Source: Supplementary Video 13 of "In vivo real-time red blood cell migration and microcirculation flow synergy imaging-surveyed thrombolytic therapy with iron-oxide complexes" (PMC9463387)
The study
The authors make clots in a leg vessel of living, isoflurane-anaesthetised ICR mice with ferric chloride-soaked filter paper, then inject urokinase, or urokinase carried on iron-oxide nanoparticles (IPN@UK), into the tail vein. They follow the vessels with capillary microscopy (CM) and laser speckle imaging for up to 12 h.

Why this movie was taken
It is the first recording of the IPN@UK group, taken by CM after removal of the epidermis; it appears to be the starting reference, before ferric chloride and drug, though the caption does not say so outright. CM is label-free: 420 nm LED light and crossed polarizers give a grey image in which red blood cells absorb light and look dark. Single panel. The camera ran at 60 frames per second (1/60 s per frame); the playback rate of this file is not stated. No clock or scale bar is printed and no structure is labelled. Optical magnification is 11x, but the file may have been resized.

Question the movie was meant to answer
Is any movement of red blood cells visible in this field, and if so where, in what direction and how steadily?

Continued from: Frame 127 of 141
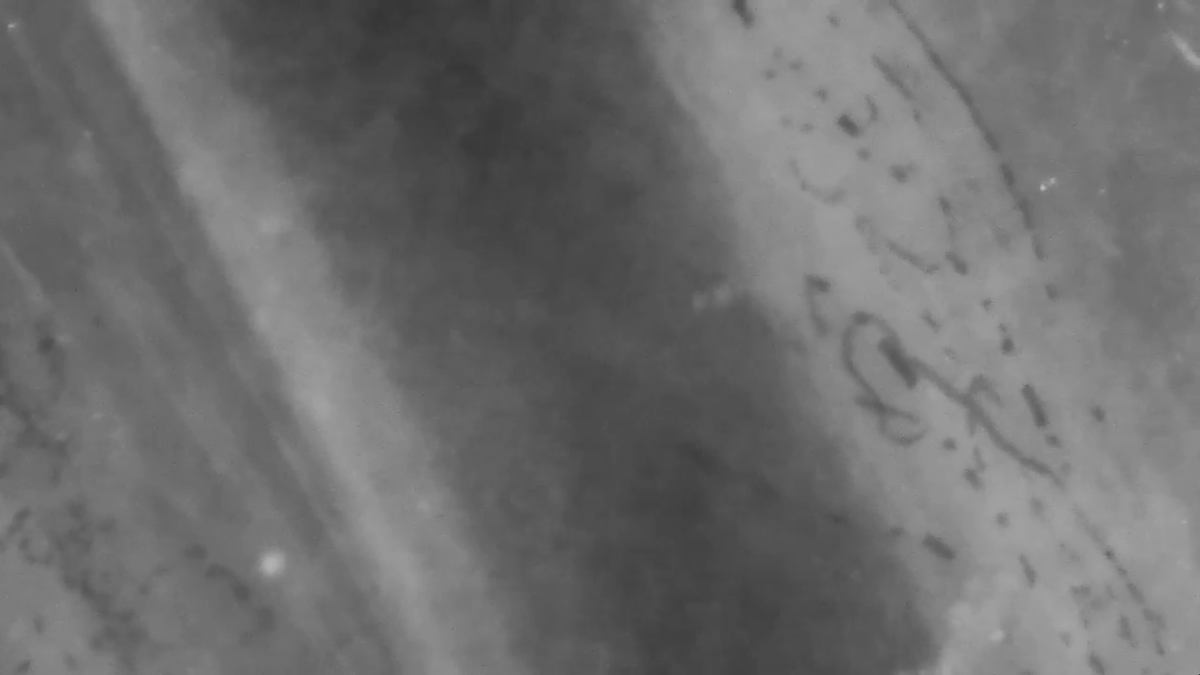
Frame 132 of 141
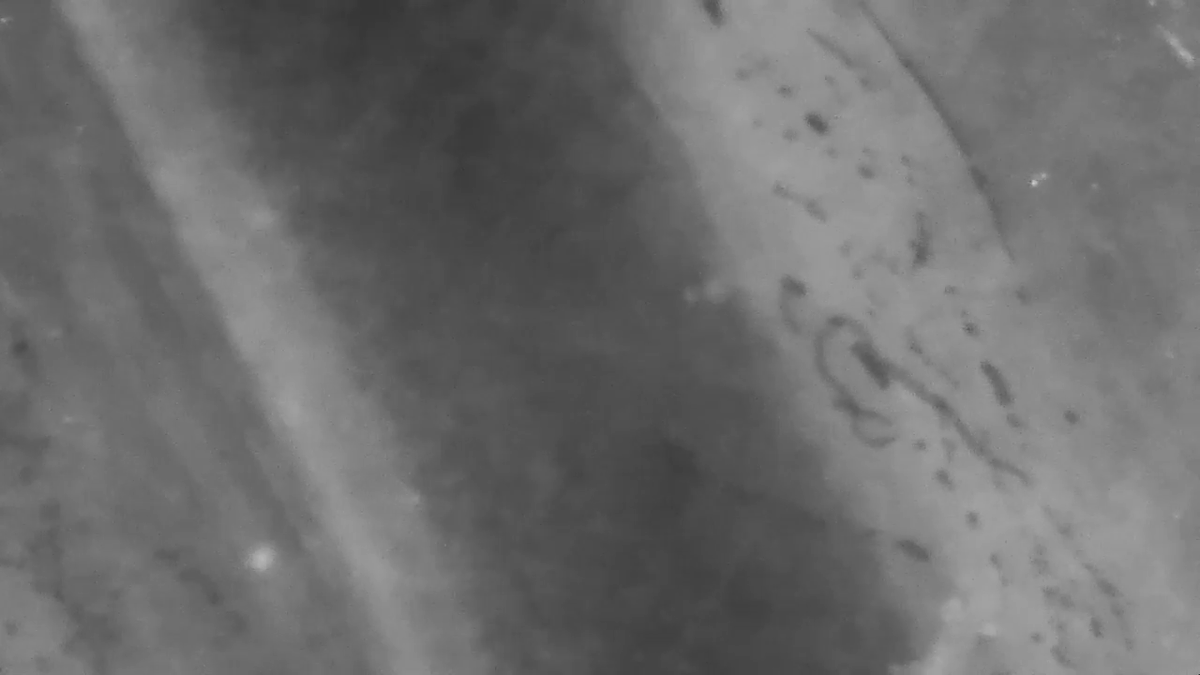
Red cells that lined the U-shaped bend have rounded it together, leaving only scattered dots in the limb nearer the large vessel. The column draws along the bend through 128 and 129, gathers at its outer end by 130, and now stands as a compact short train in the far limb. The direction is the same as for earlier columns, with a plasma-rich gap behind it. Flow in this path has slowed by about 40 percent since 125, which would let followers close up on leaders. Part of the compactness is also overlap, because a stout cell or group of the slow row, lying against the bend's far end, moves into the same place.

The stout segment beside the hairpin's long limb, its trailing dot and a dot ahead advance together toward the bend by about half the segment's length, while the hairpin and lone outer spot keep their spacing. That strengthens slow single-file flow over sliding tissue.

The tissue also shifts sideways, and the capillaries beyond the opposite wall fade together, which fits defocus rather than emptying. The hairpin stays full, and the large lumen shows no trackable cells, so flow in both remains unresolved.

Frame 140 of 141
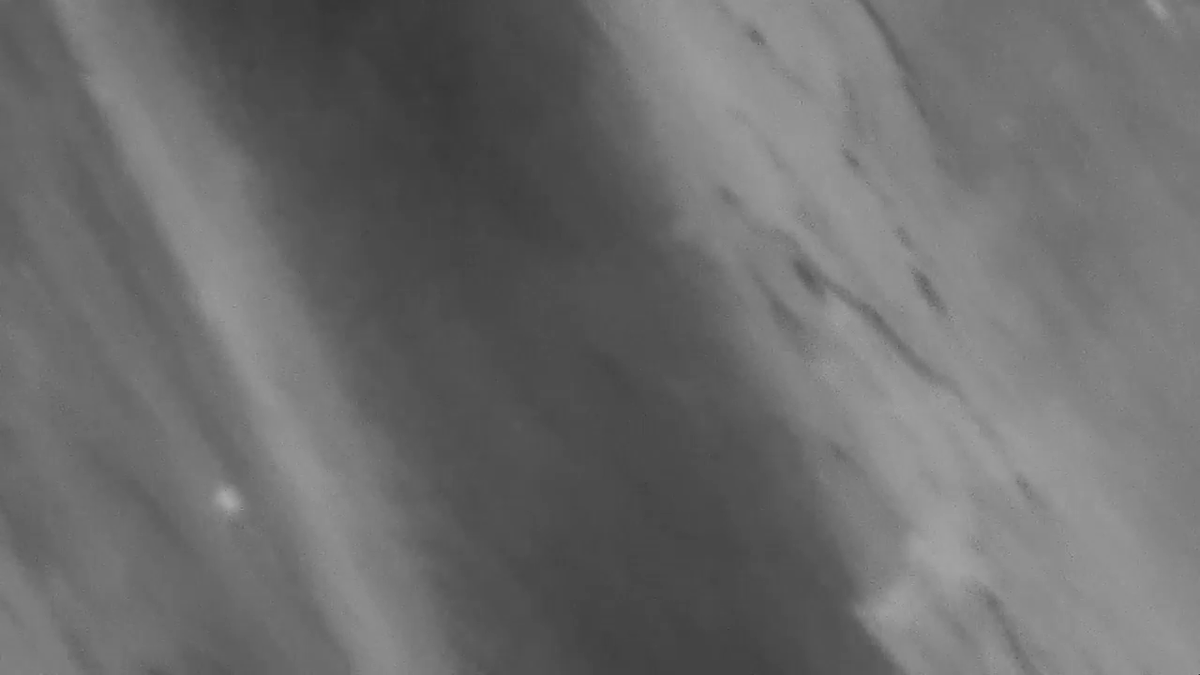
Red cell flow in the winding capillary slows again before the next tissue jerk. The cells that had rounded the bend string out along the far limb, away from the hairpin, but at about half the speed seen near 125 and more slowly still by 137. Behind them a new train appears beside the hairpin's long limb at 133 and its leading end climbs toward the apex through 138, so it is the next supply for the bend. A few darker cells alongside it creep the other way, as in the slow overlapping capillary. The stout segment creeps slightly farther toward the bend relative to the hairpin, which agrees with slow single-file flow.

By 139 fine structures begin to smear, and by now the leg tissue has jerked mainly along the large vessel's axis. Hairpin, neighbouring capillaries and opposite wall move the same way, so this is not flow. Small dots vanish through motion blur, not emptying. The two jerks lie about 1.9 s apart if every camera frame was kept, or some 31 per minute. Breathing at 75 to 97 per minute has been measured in isoflurane-anaesthetised mice (PMC4858227), so these would be unusually slow breaths, and muscle twitches remain possible.

Overall, this movie shows onward, intermittent red cell flow in side capillaries; flow in the hairpin and large lumen stays unresolved.

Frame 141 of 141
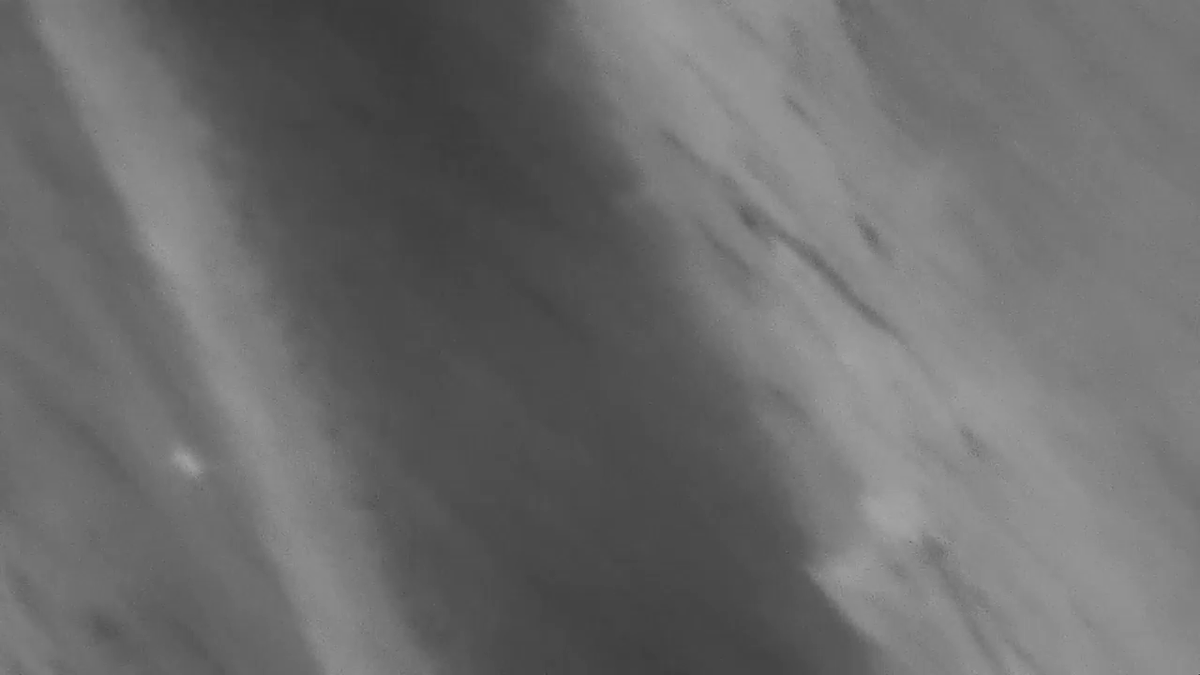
The leg tissue is still being carried by the same jerk, so this last interval shows body movement rather than any readable step of blood flow. The large vessel, the strip with the hairpin and the opposite wall all shift the same way, mainly along the large vessel's axis with a smaller component across it. The strip moves about 40 percent farther than the tissue beyond the opposite wall, as expected if soft layers stretch or shear during a breath or twitch.

The most strongly filled capillary segment keeps its red cell column, and a neighbouring stout spot travels with it. Fainter dots and threads smear along the motion, so their loss cannot be read as emptying. The large lumen keeps much the same width and shows no new plug, but its flow remains unresolved. The movie's evidence for flow still rests on the side capillaries, where red cells passed onward in intermittent trains.

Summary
The heart's pressure drives red cells through a wide leg vessel, probably a vein, and through fine capillaries beside it. If every camera frame was kept, the movie lasts about 2.3 s. In the clearest side capillary, red cells climb a thread from beside a hairpin capillary, turn at a sharp apex, descend a near limb, round a U-shaped bend and leave up a far limb, in trains separated by plasma. Direction never reverses, but speed changes: flow falls to about a quarter by frames 19-24 (0.3-0.4 s), nearly stops in the far limb, recovers to about five times the slow pace by 35-41 (0.6-0.7 s), then varies by up to about half and slows again after 125 (2.1 s). A separate row stays still until about 62, creeps forward, pauses around 109-121 and creeps on. Other cells creep in the opposite direction beside the thread. The hairpin stays filled, and the large lumen shows neither a distinct plug nor trackable cells. Breathing or muscle twitches probably cause the tissue jerks near frames 25-26 and 139-141, which carry all structures together.

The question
Partly answered. Red cell movement is visible in capillaries of the strip beside the large vessel. The clearest path is the winding capillary, thread to apex to bend to far limb, away from the hairpin, followed from frame 1 to about 138. Its direction is constant, its supply comes in bunches, and its speed is unsteady, with a near-pause at about 13-30. A stout segment and neighbouring dots move slowly in single file toward the bend (62-109, 121-138) at roughly a seventh of that speed. A slow stream runs the other way, past the apex toward the hairpin's long limb (clearest at 59-90 and 102-133). Flow in the large vessel and hairpin is unresolved, because densely packed cells offer no separable marks; this does not show stasis. The long thin outer vessel keeps the same gaps from 37 to 138 and shows no passing cells. Jerks near 25-26 and 139-141 are tissue motion.

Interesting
1. Flow slowed before both tissue jerks and recovered after the first. The early slowing was shared by the winding capillary and the slow opposite stream. A brief fall in driving pressure or compression of the tissue could do this. Confidence is high for the slowing, low for its cause or any link to breathing: jerks 1.9 s apart are slower than the 75-97 breaths per minute measured under isoflurane (PMC4858227). Recording respiration and ECG with longer movies would test it.

2. Capillaries lying side by side carried cells at several-fold different speeds and in opposite directions, which suggests unequal resistance or driving pressure. In mouse sural nerve, red cell velocity ranged from 0.12 to 7.25 mm/s (PMC7758475). Confidence is high for the different speeds, moderate that the slow rows are flow and not sliding tissue. Fluorescently labelled endothelium would show which vessels join and which only cross.

3. The hairpin stays filled while neighbours gain and lose trains. It could carry closely packed moving cells or hold stalled ones. Confidence is high that it looks filled, low about the cause. Tracking sparse labelled cells would distinguish these, and repeating this after ferric chloride and IPN@UK would test whether it responds to treatment.

